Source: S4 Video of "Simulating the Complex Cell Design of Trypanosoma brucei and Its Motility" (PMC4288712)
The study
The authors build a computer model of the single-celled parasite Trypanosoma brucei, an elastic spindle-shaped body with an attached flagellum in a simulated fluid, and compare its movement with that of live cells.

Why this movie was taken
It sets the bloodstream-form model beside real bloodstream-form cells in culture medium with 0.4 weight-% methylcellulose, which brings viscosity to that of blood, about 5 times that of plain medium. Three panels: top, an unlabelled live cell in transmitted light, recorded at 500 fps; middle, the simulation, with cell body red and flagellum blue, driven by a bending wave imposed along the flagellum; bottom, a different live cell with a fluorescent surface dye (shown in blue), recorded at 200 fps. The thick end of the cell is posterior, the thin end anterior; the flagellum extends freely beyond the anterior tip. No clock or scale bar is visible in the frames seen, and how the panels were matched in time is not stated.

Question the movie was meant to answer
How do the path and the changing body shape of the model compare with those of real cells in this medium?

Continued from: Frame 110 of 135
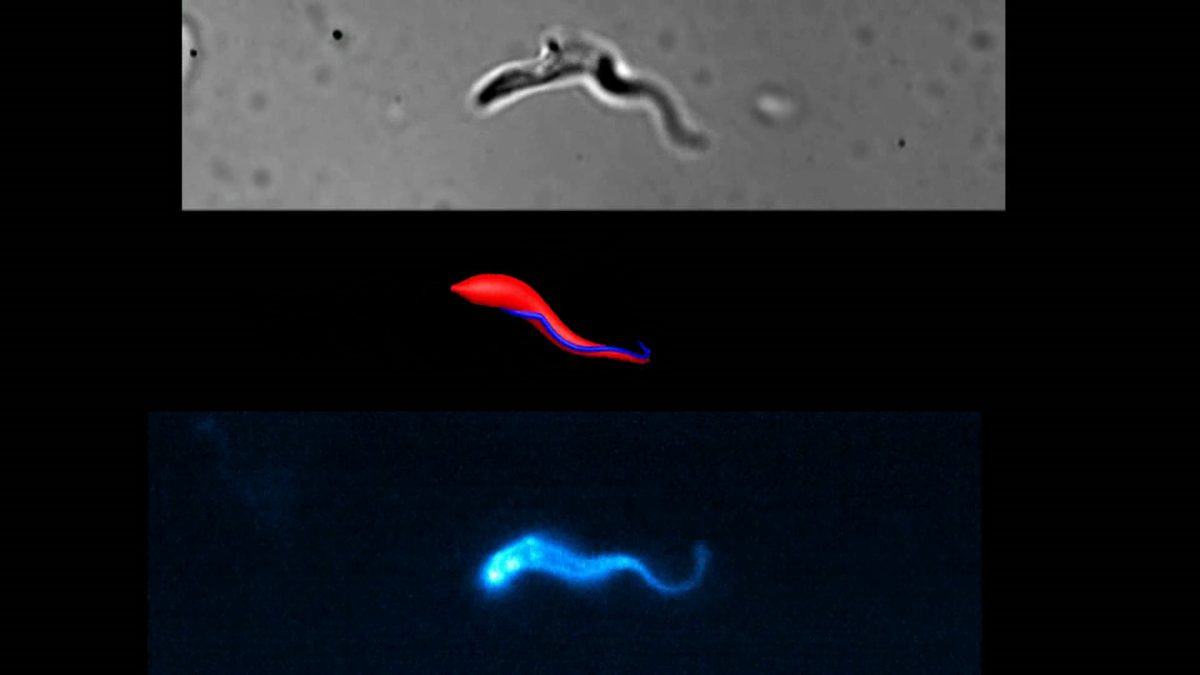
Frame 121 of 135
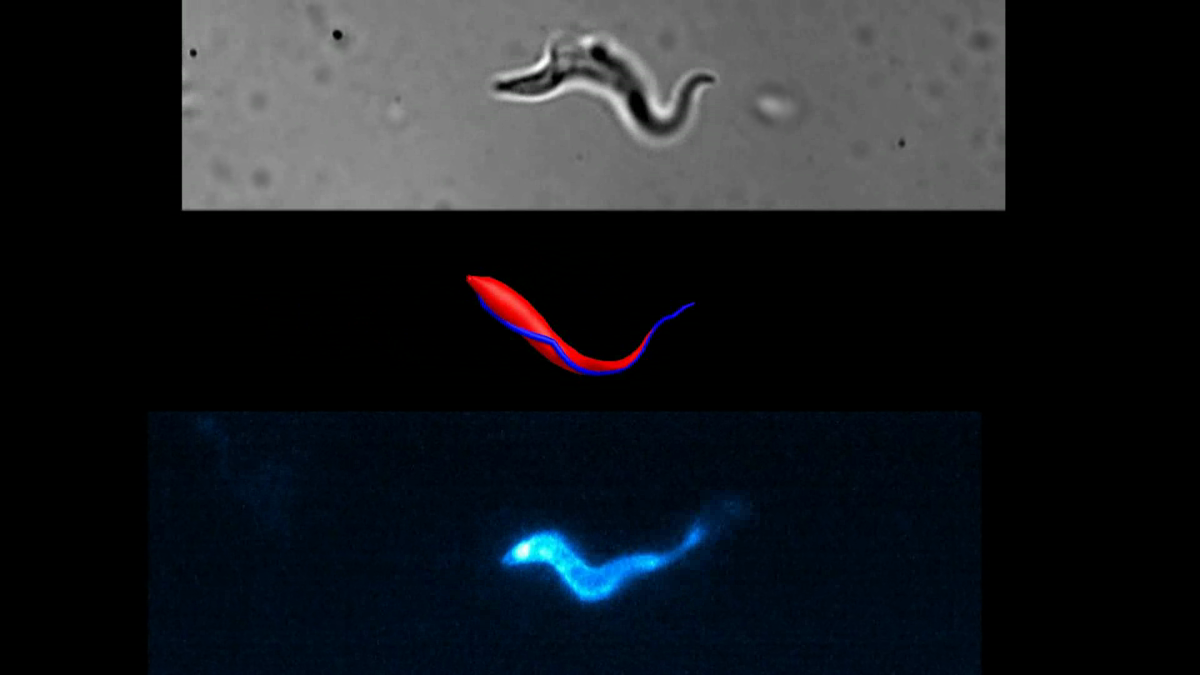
The trypanosomes are feeding one new trough from the tip into the body, and each posterior end moves forward by roughly a twelfth of cell length. The dyed cell's tip swings up and over, while its trough slides back through the medium by about a third of a body length and folds the thicker body. Its tip then becomes a bright point with blurred flagellum beyond, repeating the probable out-of-focus phase. The unlabelled cell's tip follows up and over, leaving a tight anterior trough; its anterior knot splits along the bend, so it probably reflects local tilt.

The model's free flagellum unhooks and passes its trough into the body, but one broad U replaces the crest-and-trough that live cells retain. More of its posterior flagellum becomes visible, consistent with roll, although its anterior course also shifts with bending.

One of the dyed posterior points becomes much the brightest, just ahead of the tapered end, but a dimmer one stays about a fourteenth of a cell length ahead of it. The same pair was visible at frame 41 and it travels with the body, so it is cell structure rather than a passing wave. A pocket with endosomes in front of it would fit, since endosomes fill the region between pocket and nucleus (PMC11018342), but dye alone cannot show this.

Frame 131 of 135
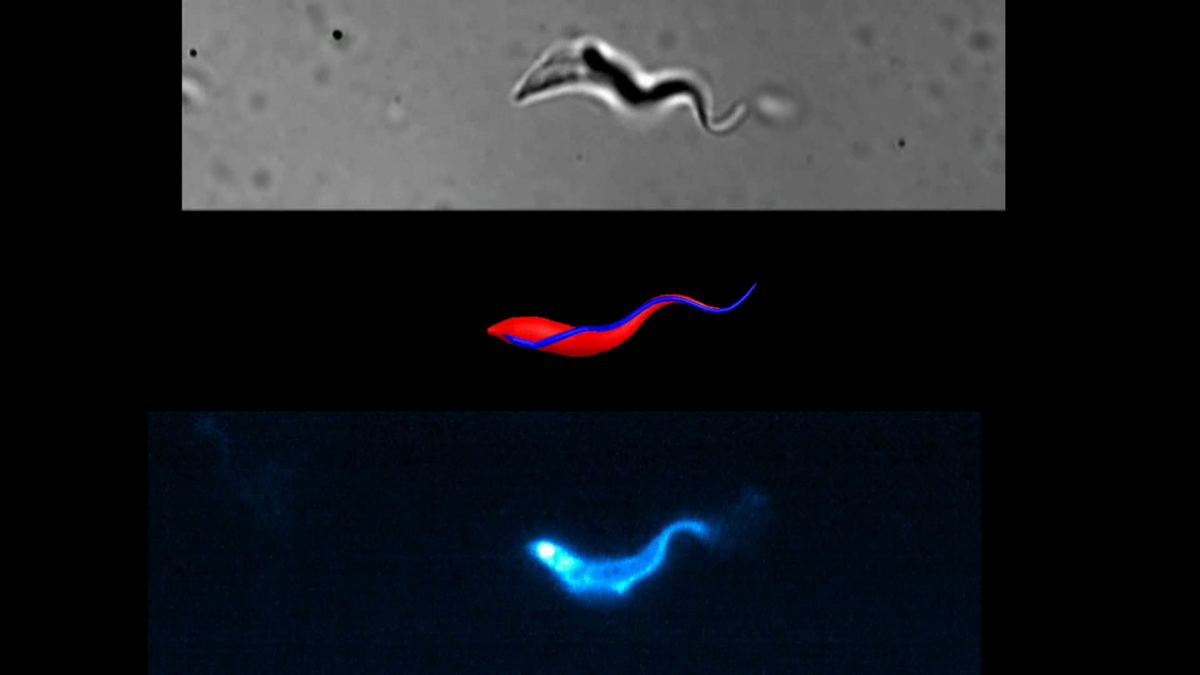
The trypanosomes launch another crest from the tip while the posterior bend runs out, and both live posterior ends advance by just under a tenth of a cell length. In the unlabelled cell, the tip curls over, points down, then flicks up, leaving a complete short S-wave. Its trough moves rearward and its separate knots merge into a dark band as the humped posterior smooths into an arch, again fitting changing tilt.

The dyed cell's distal flagellum reappears beyond a blurred gap, joins the body in one sharp line, then hooks over, with a faint stretch beyond probably out of focus. Its sharp trough spreads into a broad U without much rearward travel, so slip varies through the beat.

The model's single U was only a phase: it too regains a crest and trough, though straightening accounts for much of its tip's advance. Its flagellum crosses the facing surface and reaches the upper edge at mid-body, where it last lay about 70 frames ago. The model is therefore nearing the end of a second full turn, each taking about ten of its beats. The imposed wave therefore reproduces the sequence, if not the live cells' tightest bends.

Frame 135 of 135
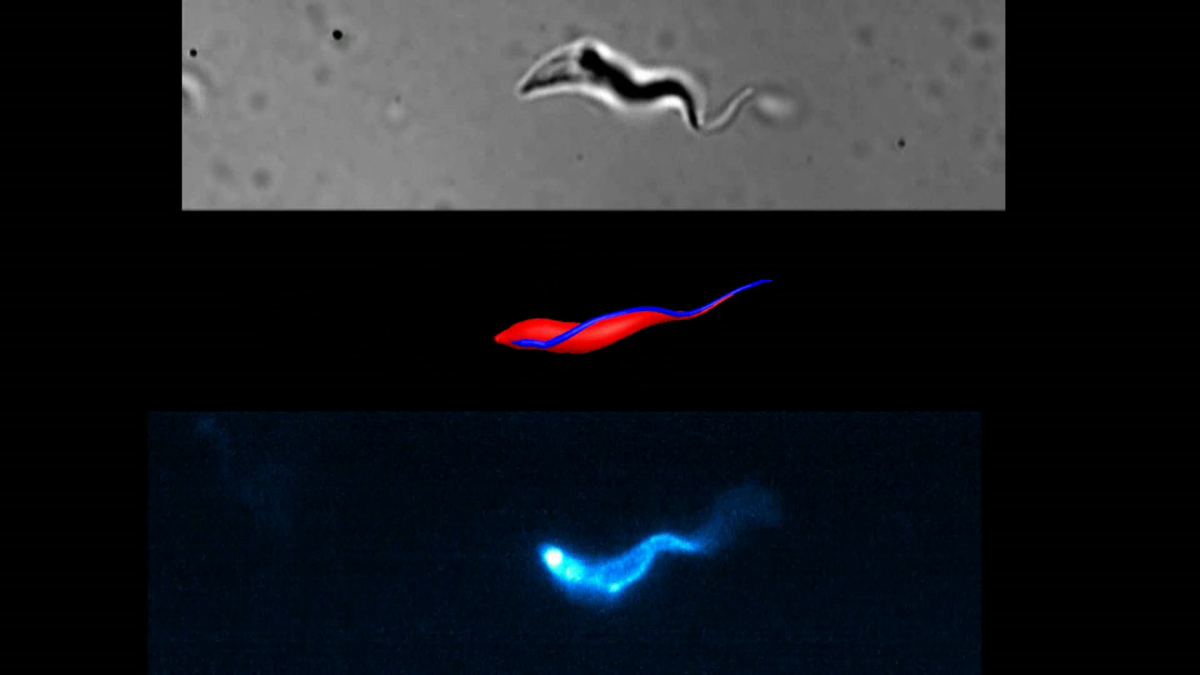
In the last part of a beat, the trypanosomes pass their newest bends from the thin anterior into thicker body. In the dyed cell, the anterior crest slides rearward and flattens while the trough behind it barely moves in the medium, so the body slips past it, gaining about a twentieth of its length. Its distal flagellum spreads from a faint spot into a broad haze, so it is probably moving further out of focus rather than losing dye. The unlabelled cell's tip straightens upward as its anterior trough moves rearward, but its posterior end scarcely advances.

The model's crest and trough also run rearward and flatten. Its tip gains about twice as much as its posterior end, so straightening again exaggerates the progress. Its flagellum now follows the upper edge from mid-body, fitting continued roll.

Overall, the model reproduces the tip-to-base wave, forward swimming and rolling. Two mismatches remain. The live anteriors bend more tightly, and each live beat carries the cell further: the model needs about 19 beats for nine-tenths of a cell length, whereas the dyed cell gains slightly more than one length in about 11 and the unlabelled cell about one in 8 or 9. The cause, perhaps flexibility or wave shape, is unresolved here.

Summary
*T. brucei* swims because its flagellum makes bends at the anterior tip, and its attachment passes them into the elastic body. The bends run rearward, flattening or merging in the thicker posterior, while drag on the moving bends pushes the cell tip-first. There is no clock, so times are frame numbers.

At frame 1 all three bodies were already bent; by frames 13–25 new tip bends and rearward travel were clear. Frames 41–53 showed bends slipping backward through the medium and folding even the thick posterior. Bends died out or merged at frames 65–73 and 96, and new short waves formed at 110–131. Live tips repeatedly blurred, probably leaving the focal plane. The model's flagellum crossed the facing surface (41), regained its first-frame course (67), passed largely behind (73–82) and returned (110), so the model rolled almost two full turns. From frame 1 to 135, the live posterior ends advanced about 1.0–1.1 cell lengths and the model's about 0.9.

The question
The movie answers this partly. The model follows a similar path: all three move forward along a nearly straight course while the posterior end swings from side to side, as a rolling cell on a helical path would. The swing spans about a quarter of a cell length in the model and the dyed cell and about a tenth in the unlabelled cell. The model also reproduces rearward bends, a shared anterior trough (41), merging into a broad arch (96) and roll.

There are two main mismatches. The live anteriors bend more tightly, especially at 73, 110 and 131. The model also gains less per beat: about 0.05 cell lengths, against about 0.10 in the dyed cell and 0.12 in the unlabelled cell, with roughly 19, 11 and 8–9 beats in the movie. This comparison does not depend on how the panels were timed. Two live cells, projected views and undocumented time matching still prevent a firm comparison of speed or of beat frequency in seconds. The imposed wave also means that the movie cannot test how the beat arises.

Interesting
1. The dyed cell's posterior spot sharpens and blurs repeatedly, and a dimmer point keeps its place about a fourteenth of a cell length ahead of it (41, 65, 110, 121, 131). The pair could be dye in the flagellar pocket and in the endosomes that lie between pocket and nucleus (PMC11018342); moderate confidence that it is localised, low on identity. Pocket and endosome markers, with endocytosis blocked in the cold, would test this.

2. Each cell repeats its pose: the model about every 68 frames (some 10 beats), the dyed cell about every 65–70 (5–6 beats; 1, 67 and 135 look alike) and the unlabelled cell after about 109 (roughly 7 beats; 1 and 109). If each repeat is one roll, this is near the 8 ± 2 beats per turn measured in other live cells (PMC3499580). High confidence for the model, whose flagellum is visible all round; moderate for the live cells, because beat phase could contribute. Fast three-dimensional imaging with a labelled flagellum would settle it.

3. Live anteriors bend more tightly than the model's and carry the cell further per beat. The real anterior could be more flexible, as the authors state for their companion video in plain medium, or the flagellum could drive stronger curvature there. Moderate confidence in the differences, low in their cause and in whether one explains the other. Local stiffness measurements and simulations varying stiffness and wave shape separately would help.

